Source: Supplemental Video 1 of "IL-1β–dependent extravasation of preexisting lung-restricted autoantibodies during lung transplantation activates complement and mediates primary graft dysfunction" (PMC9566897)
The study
The authors transplant left lungs between genetically matched mice, give recipients antibodies against the lung self-antigens collagen type V (COLV) and K-alpha1 tubulin, and test what these antibodies do to the graft.

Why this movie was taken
It is one of two intravital two-photon movies following injected antibody in the left lung of a living, anaesthetised, ventilated mouse. Green: blood vessels, filled with intravenous FITC-dextran (2 million Da). Magenta: anti-COLV antibody conjugated to phycoerythrin (PE), 1 mg/kg intravenously. Single panel; the field is about 512 x 512 µm, scale bar 50 µm. The printed clock runs from 0 to 15 min. The methods describe imaging for 5 min before and 15 min after antibody injection; whether the clock starts at injection is not stated. Frames were averaged to reduce breathing movement. The caption does not say whether this lung is transplanted or an untransplanted control.

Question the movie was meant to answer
Does the labelled antibody signal in the lung change over the recording, and if so when and where?

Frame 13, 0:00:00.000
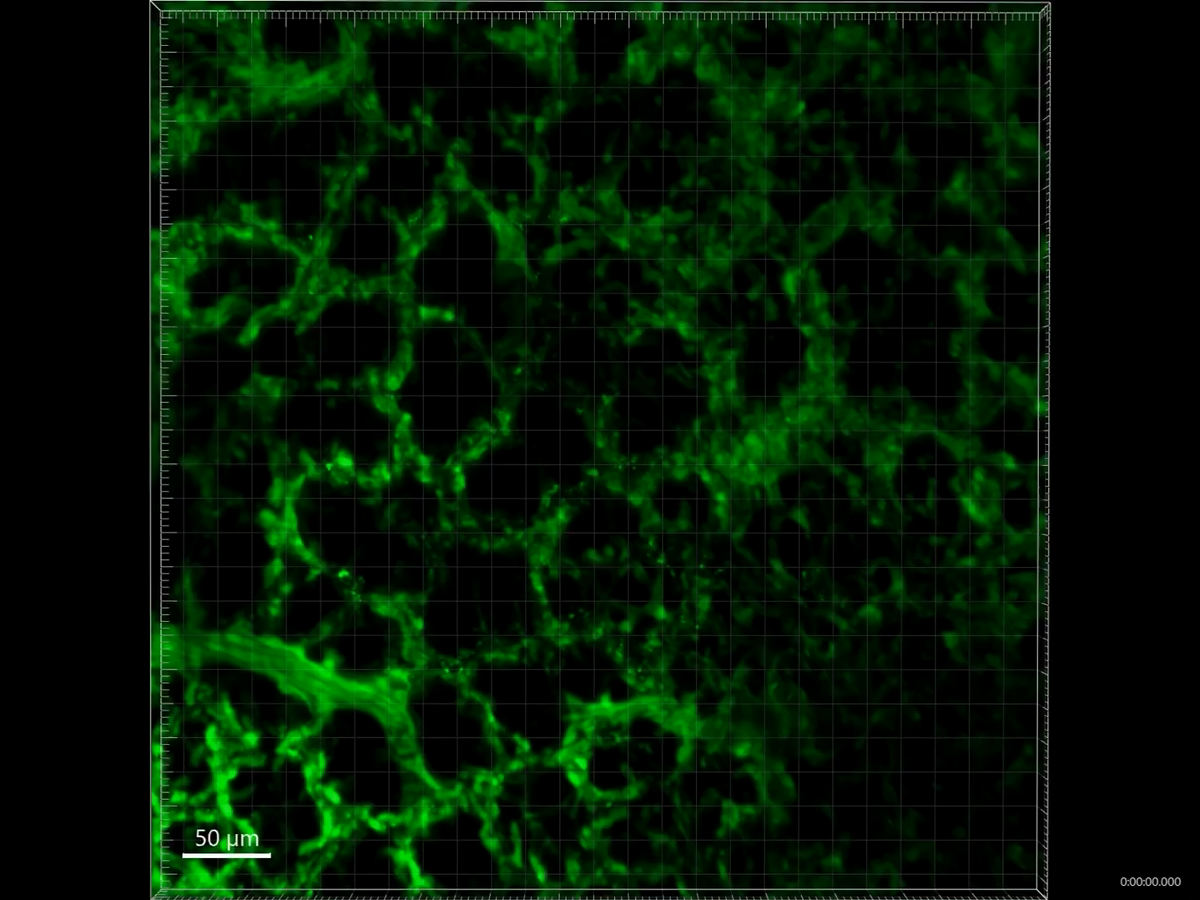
The capillaries of this living lung are carrying dextran-filled plasma around air-filled alveoli, and no anti-COLV antibody is detectable yet. The opening title calls this a control lung, so COLV should be in its ordinary, uninjured setting. The alveoli are the dark, rounded spaces tens of micrometres wide. Capillaries fill their thin shared walls, where gas crosses endothelium, a sparse matrix and epithelium. A wider vessel beside them narrows and joins this network; the streaks along its length fit flowing blood, with red cells excluding the dye, although averaging prevents following single cells.

The 2 million Da dextran is too large to cross intact endothelium readily, so it marks perfused lumens. It outlines the walls and leaves the airspaces dark, so there is no evident flooding with dextran, though this does not exclude leakage of smaller molecules. Weaker signal on one side could mean lower perfusion or simply greater depth. Small bright puncta in some walls may be dextran taken up by phagocytes, or aggregates.

Collagen V is a structural protein of the extravascular matrix, which probably keeps it from circulating antibody in a healthy lung (PMC11235341). The movie can therefore show whether circulating antibody stays in a control lung or merely passes through. The absent PE signal gives a baseline, but cannot tell us whether antibody has yet been injected or is still too dilute to see.

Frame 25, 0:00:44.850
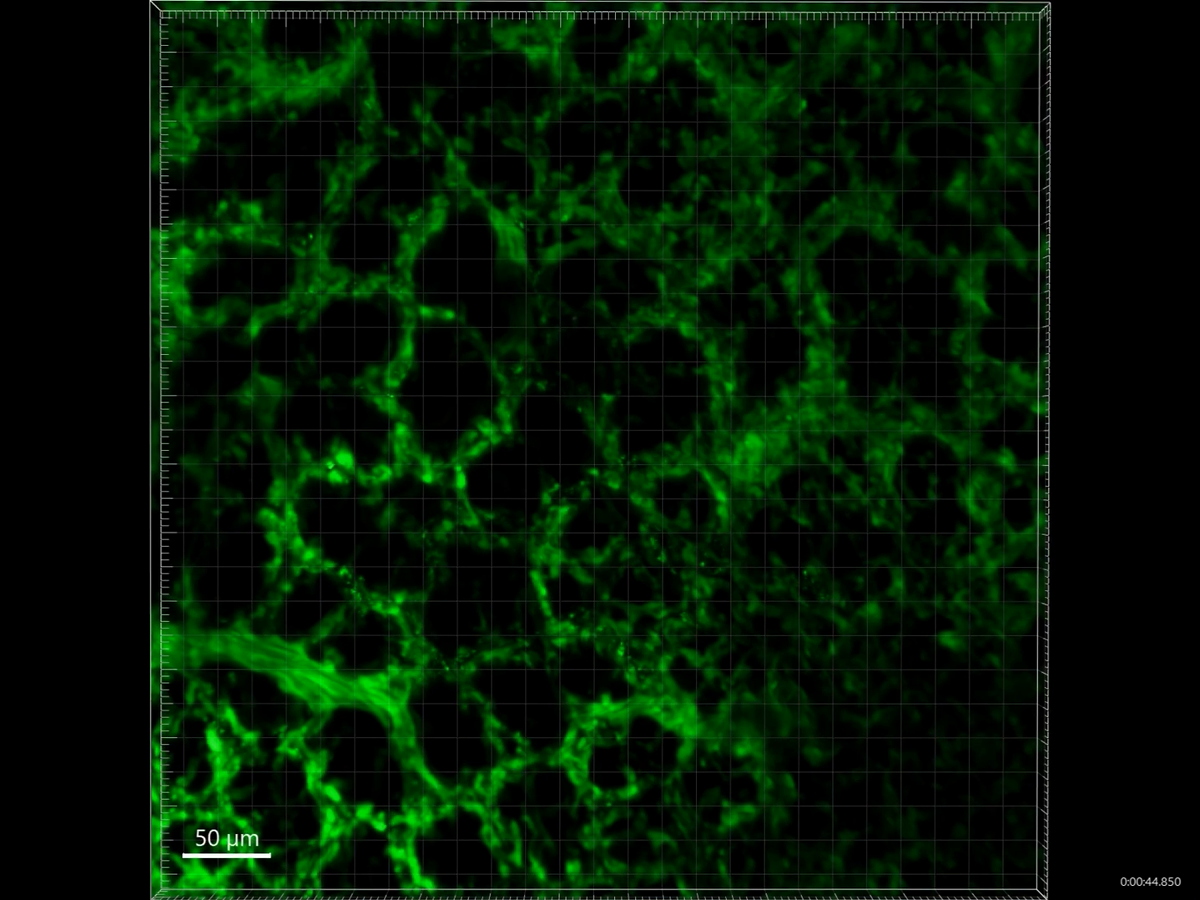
The lung keeps its capillaries perfused, and anti-COLV antibody is still undetectable at 45 s. The lung is the first capillary bed that venous blood meets, so an intravenous bolus normally arrives within seconds. Either injection has not yet happened, or the PE in plasma and on tissue is below detection. Absence of binding cannot be concluded yet.

The alveolar walls differ between the opening image and the one new image of this interval, shown from 34 s. Some capillary segments sharpen, including a straight one along a central septum, while neighbouring stretches fade and small rings of wall appear. Because this happens across much of the field at once, slightly different inflation or depth has probably brought other parts of the septa into focus. Local capillary recruitment is possible but would not readily explain the simultaneous shift. The same image is repeated while the clock runs on, so its stillness says nothing about the lung coming to rest.

Dextran still outlines the walls, the airspaces remain dark, and the wide vessel keeps its flow-like streaks, so there is no visible sign of gross leakage or lost perfusion.

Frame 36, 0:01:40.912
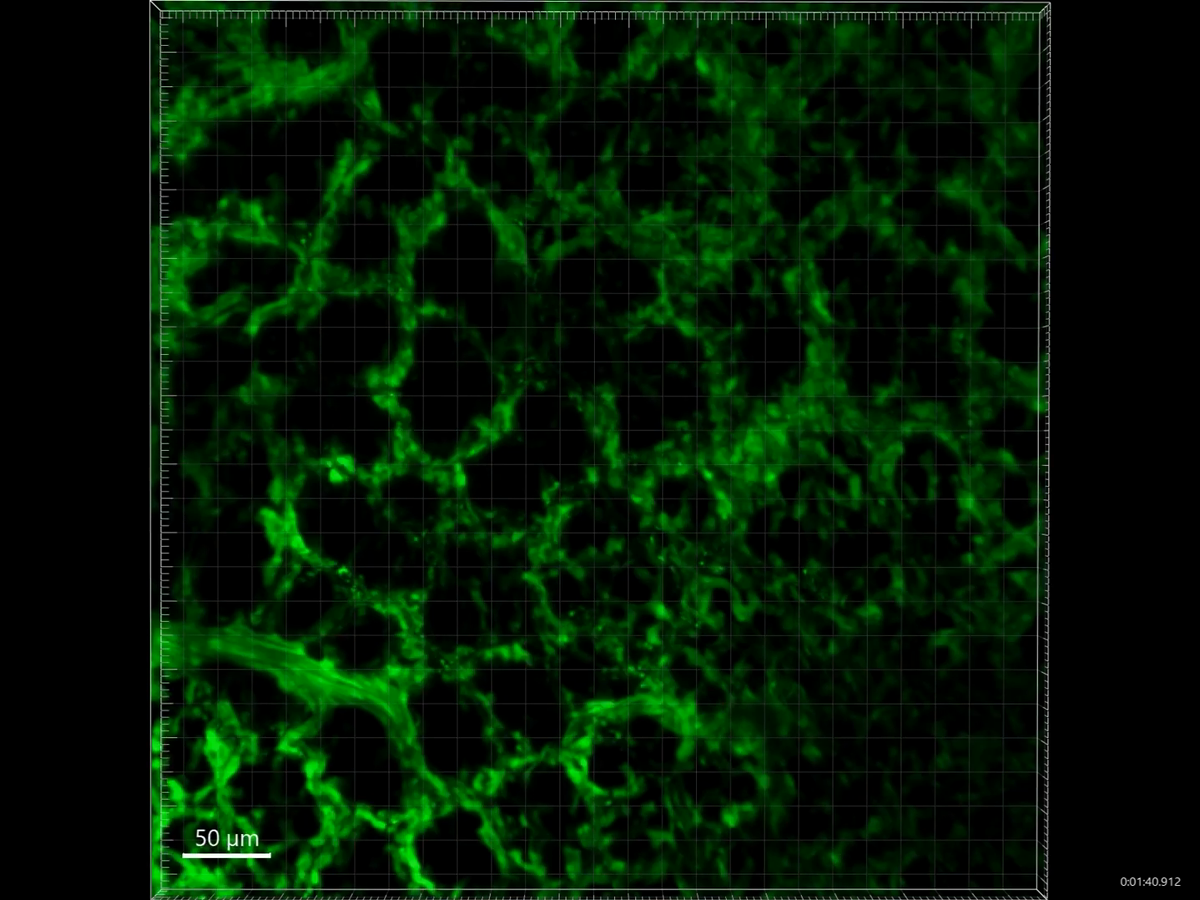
Blood keeps filling the alveolar capillaries, and anti-COLV antibody is still undetectable at 1 min 41 s. Circulation normally spreads an intravenous dose through the lung within seconds, so if the clock started at injection, antibody in plasma would have to be below detection; equally, it may not have been given yet.

The septa sit slightly differently in each of the three new images of this interval, about 22 s apart. The straight central capillary fades, while winding capillary loops and a wall segment elsewhere come into view. Small differences in inflation or depth probably carry different parts of the septa through the focal plane from image to image; local capillary recruitment remains possible but is not needed.

Some bright puncta stay in the same septal stretch while blood in the wide vessel remains streaked, so they are probably held in the wall, such as dextran inside phagocytes or lodged aggregates. Airspaces stay dark, with no visible dextran flooding.

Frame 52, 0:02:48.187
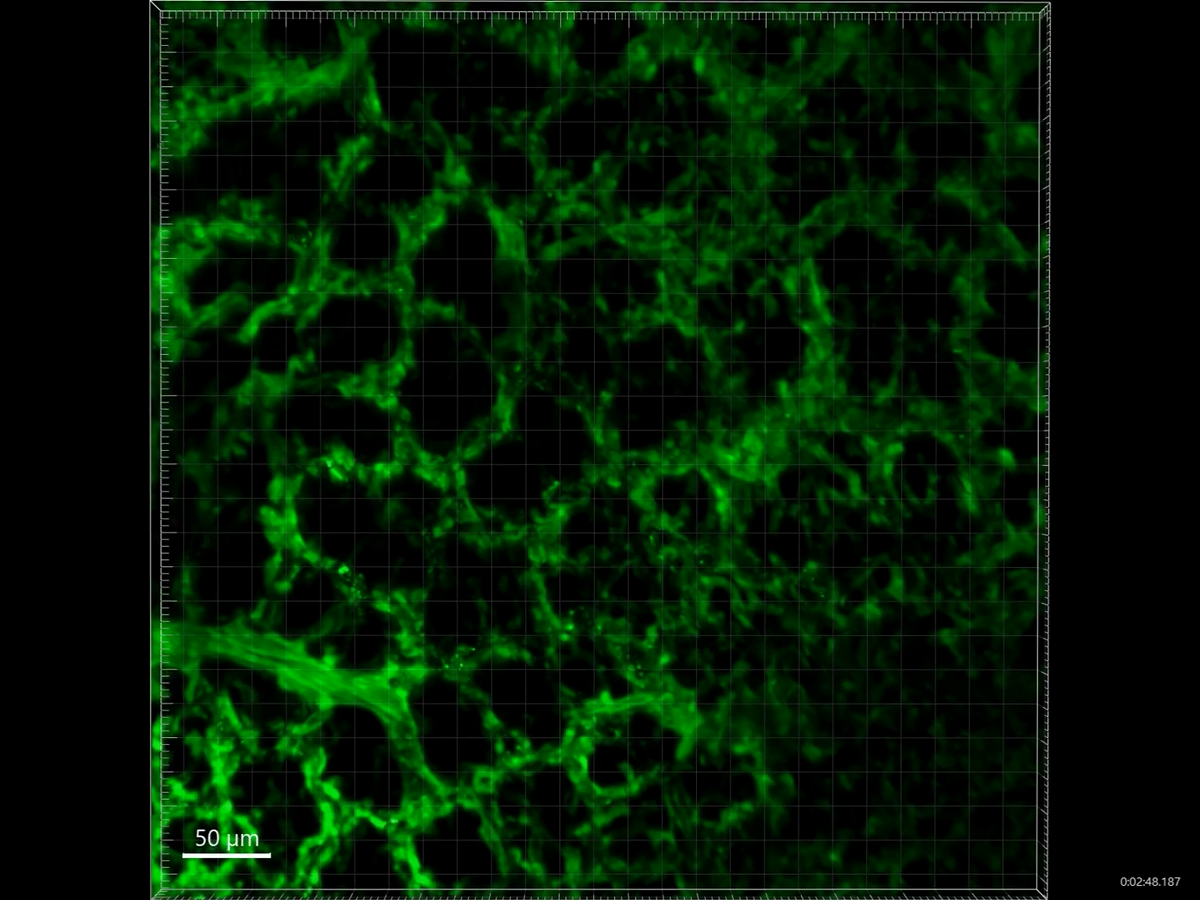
Blood still perfuses the alveolar capillaries, and no anti-COLV antibody is detectable at 2 min 48 s. After nearly three minutes, injection at clock zero looks less likely, because slow delivery to the lung would not explain the absence; a plasma level below detection remains possible.

The septa differ again in the two new images of this interval, shown from 2:14 and 2:37; each is repeated until the next, so the timing and speed of the movement are unknown. The first image brings in a perfused septum that closes off what had looked like one larger airspace, while a nearby straight capillary shortens. These changes occur together across several alveoli, so small changes in inflation or depth explain them better than new vessels opening.

Bright puncta stay in the same septum near the wide vessel through both images, strengthening the case that they are held in the wall, probably inside phagocytes. The airspaces remain dark, with no visible dextran flooding.

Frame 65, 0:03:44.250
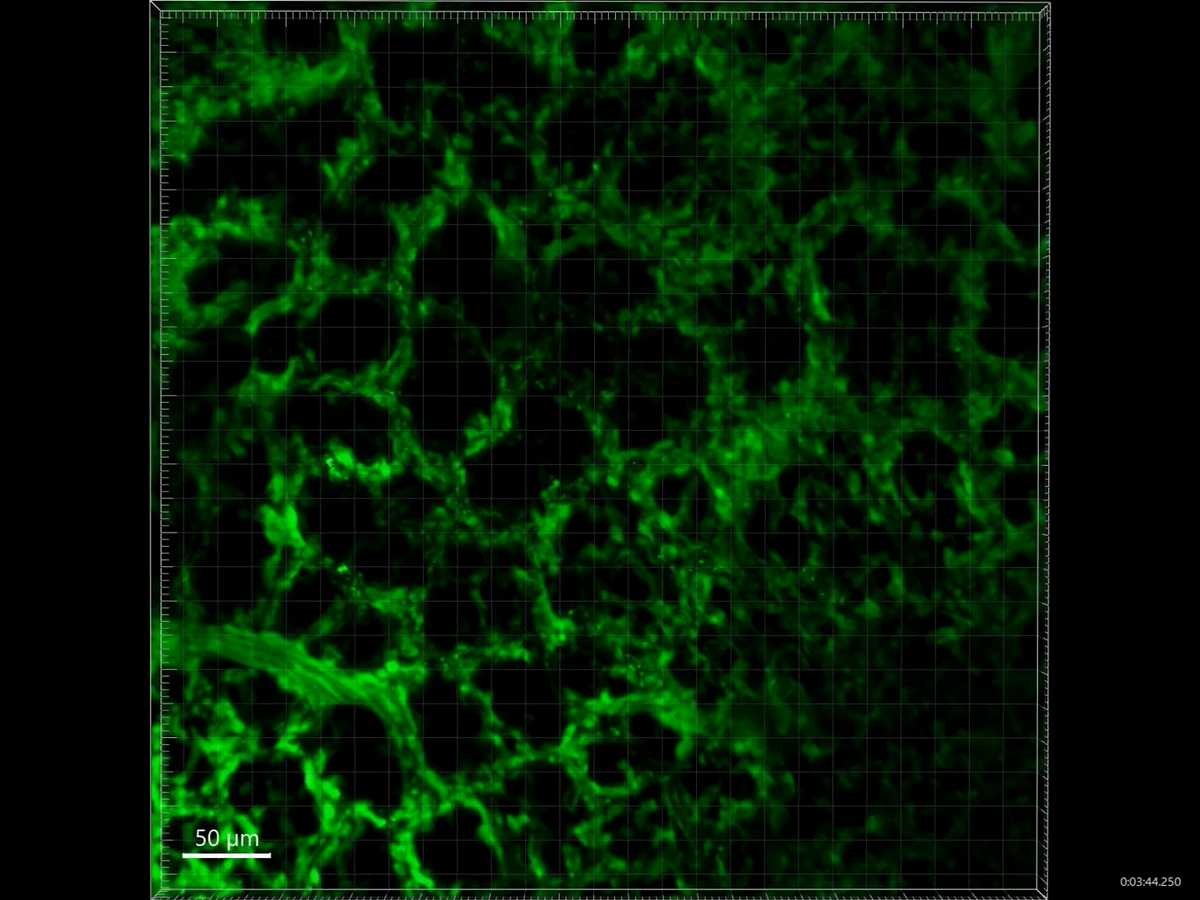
The lung's alveolar capillaries stay perfused, and anti-COLV antibody is still undetectable at 3 min 44 s. This increasingly fits a baseline recorded before injection, though the frames cannot prove it; nothing can yet be said about whether COLV is exposed or bound.

The septa differ in both new images of this interval, shown from 2:59 and 3:22 and then repeated. In the second, a short capillary segment flares into view on a central septum, and the septum above the wide vessel brightens. Other stretches weaken at the same time, so tissue motion through the focal plane remains likelier than a local rise in blood flow.

The wide vessel's lengthwise streaks are crisper in the second image, probably because the plane now cuts its lumen differently; a change in flow speed cannot be excluded. Puncta persist in the septum beside it, as expected if they are held in the wall, and the airspaces show no dextran flooding.

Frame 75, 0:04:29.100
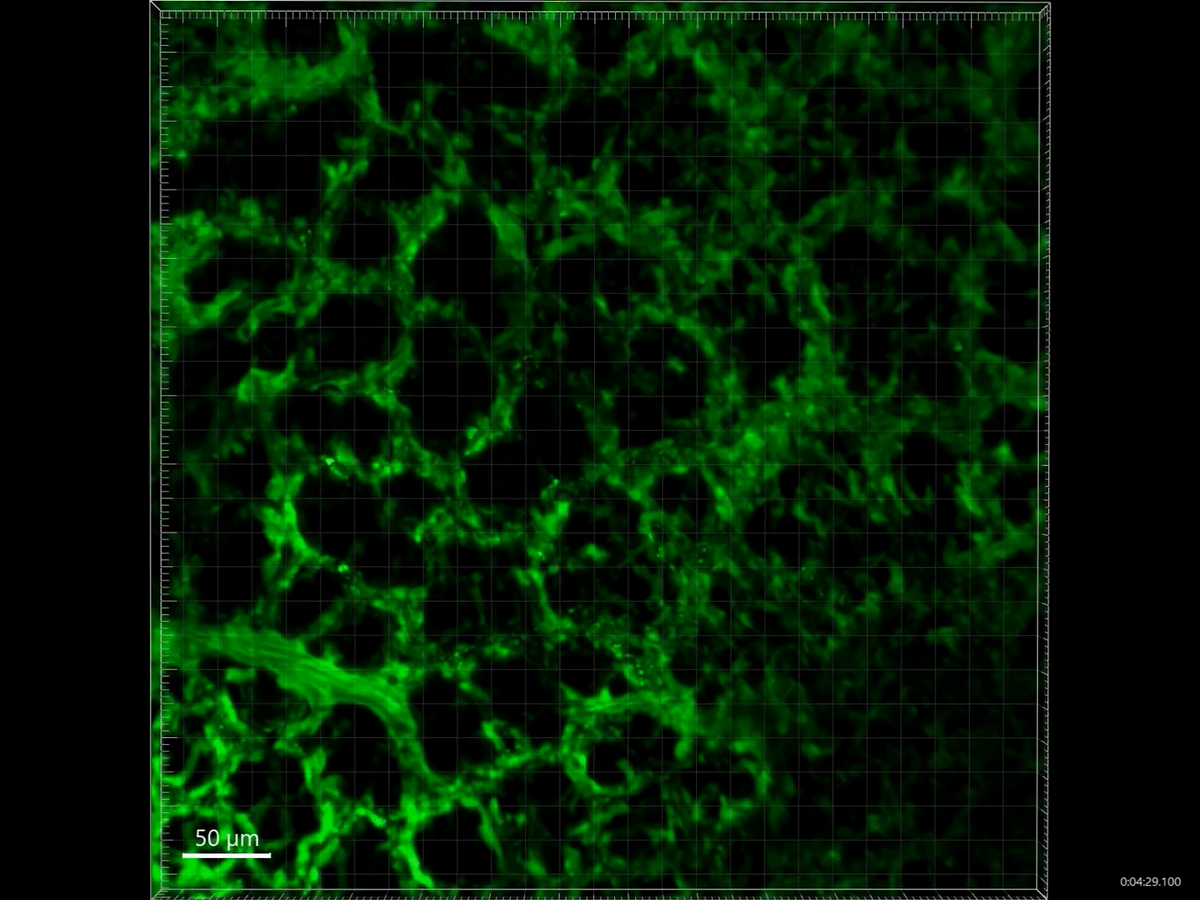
Blood continues to perfuse the alveolar capillaries, and anti-COLV antibody is still undetectable at 4 min 29 s. If the clock began with the 5 min pre-injection baseline described in the methods, this absence is expected and says nothing yet about COLV exposure.

The visible capillary mesh is slowly becoming denser: dark open airspace has fallen from about 49% of the field at clock zero to about 43%. In the two new images of this interval, from 3:55 and 4:18, capillaries fill in a curved wall around a central alveolus, and small isolated patches of dextran appear inside two airspaces. These patches are compact and leave the surrounding air dark, so they are probably capillary loops on the alveolar floor or roof grazing the focal plane, rather than leaked plasma, which should spread along the surface or fill the space. Slow deflation, a drifting depth or more capillaries filling could all thicken the mesh; none can be separated here.

The wide vessel keeps its lengthwise streaks, consistent with continuing flow, and puncta persist in the nearby septum.

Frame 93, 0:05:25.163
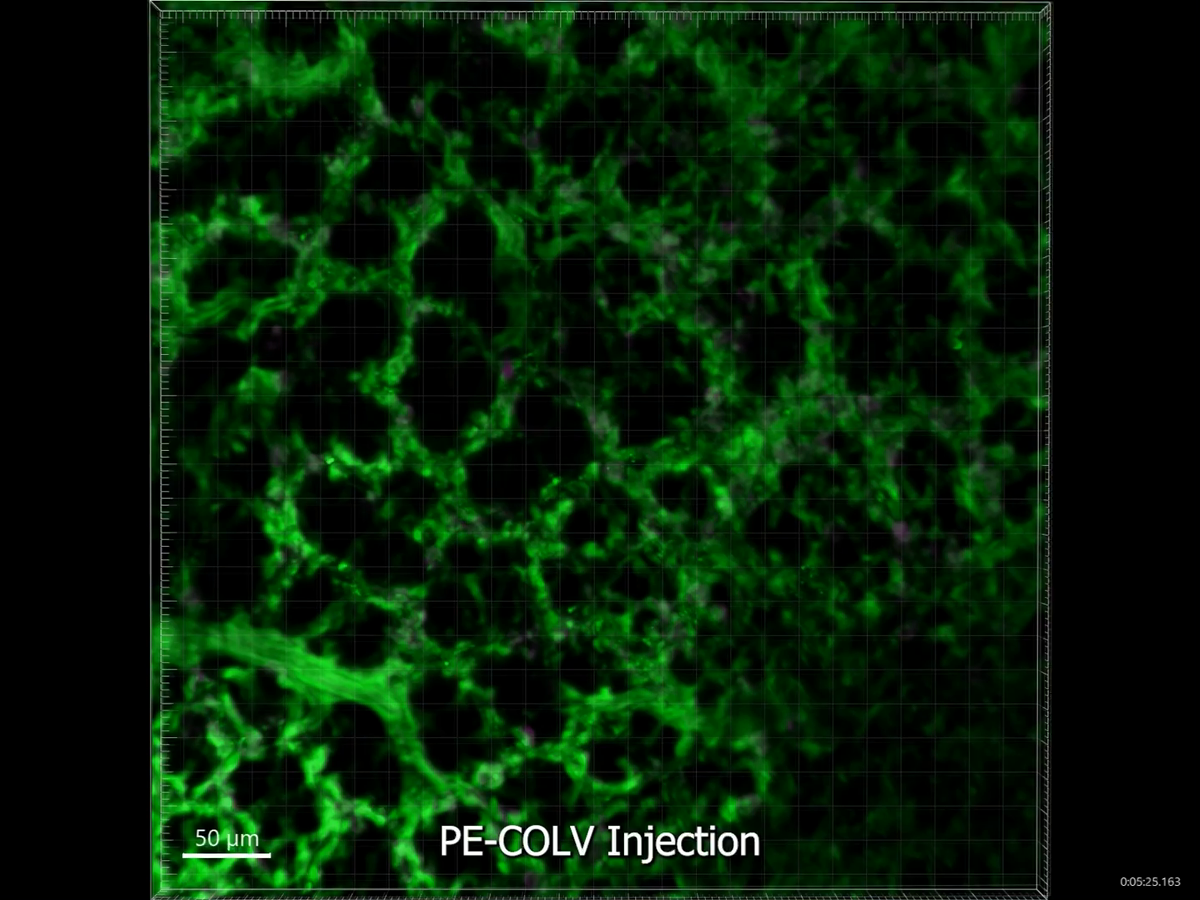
Anti-COLV antibody is fading into view, but as a change of recording rather than as an arrival caught on camera. The clock freezes at 5:25, the injection label comes on, and PE, first faintly visible from about 5:03, rises together with a second set of tissue outlines. A later recording is therefore probably being blended in, and this rise cannot be read as delivery or binding kinetics. The preceding five minutes remain a pre-injection baseline, so the earlier absence of PE says nothing about COLV exposure.

Two kinds of PE signal are already present. The wide vessel's lumen carries faint PE along the same streaks as its dextran, where there was none before, so antibody is circulating in plasma. Stronger patches lie in many septa, some over dextran-filled capillaries and a few with little dextran. Capture in the walls is possible, through exposed COLV, Fc receptors on leukocytes or lodged aggregates, but uneven plasma filling of the capillaries could look similar. Whether the patches persist will help distinguish retention from passage.

The airspaces remain largely dark, with no visible flooding.

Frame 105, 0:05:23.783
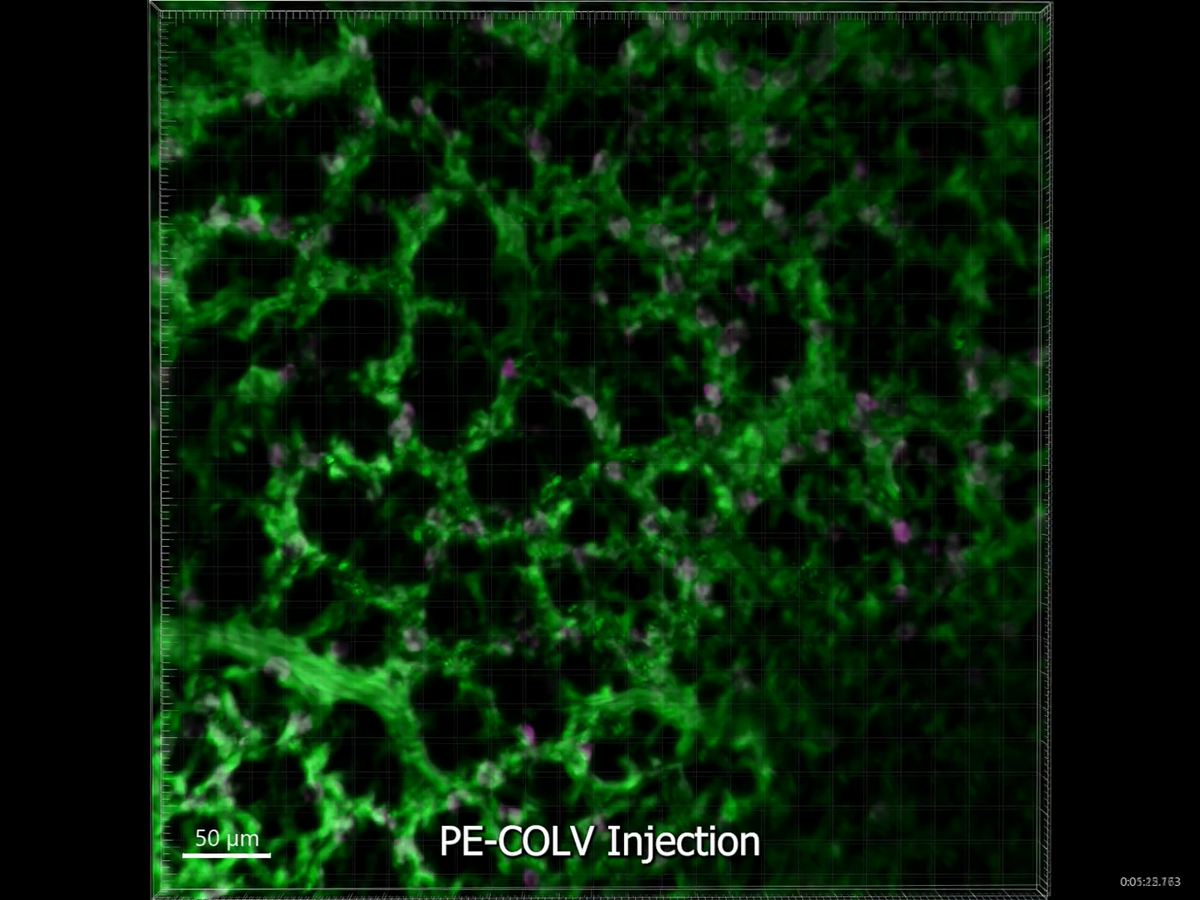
Anti-COLV antibody now appears both dissolved in plasma and concentrated on cell-sized bodies in the alveolar walls. PE patches resolve into many rounded spots roughly 10 µm across, some with dimmer centres, while the wide vessel's lumen carries weaker, streaked PE that follows the dextran. The spots fit antibody on or in cells, probably leukocytes held in capillaries or septal macrophages binding it through Fc receptors or COLV on their surfaces. Epithelial cells at alveolar corners are another possibility. A fibrillar matrix alone would more likely give strands or sheets, though patchy COLV exposure remains possible.

The printed clock runs backward, with overlapping digits, so the movie is blending two recordings, about half of each by now. Relative to how far the blend has gone, PE is roughly constant, so the antibody was already on these bodies when the second recording began; its first binding was not captured. Airspaces remain dark, with no visible dextran flooding.

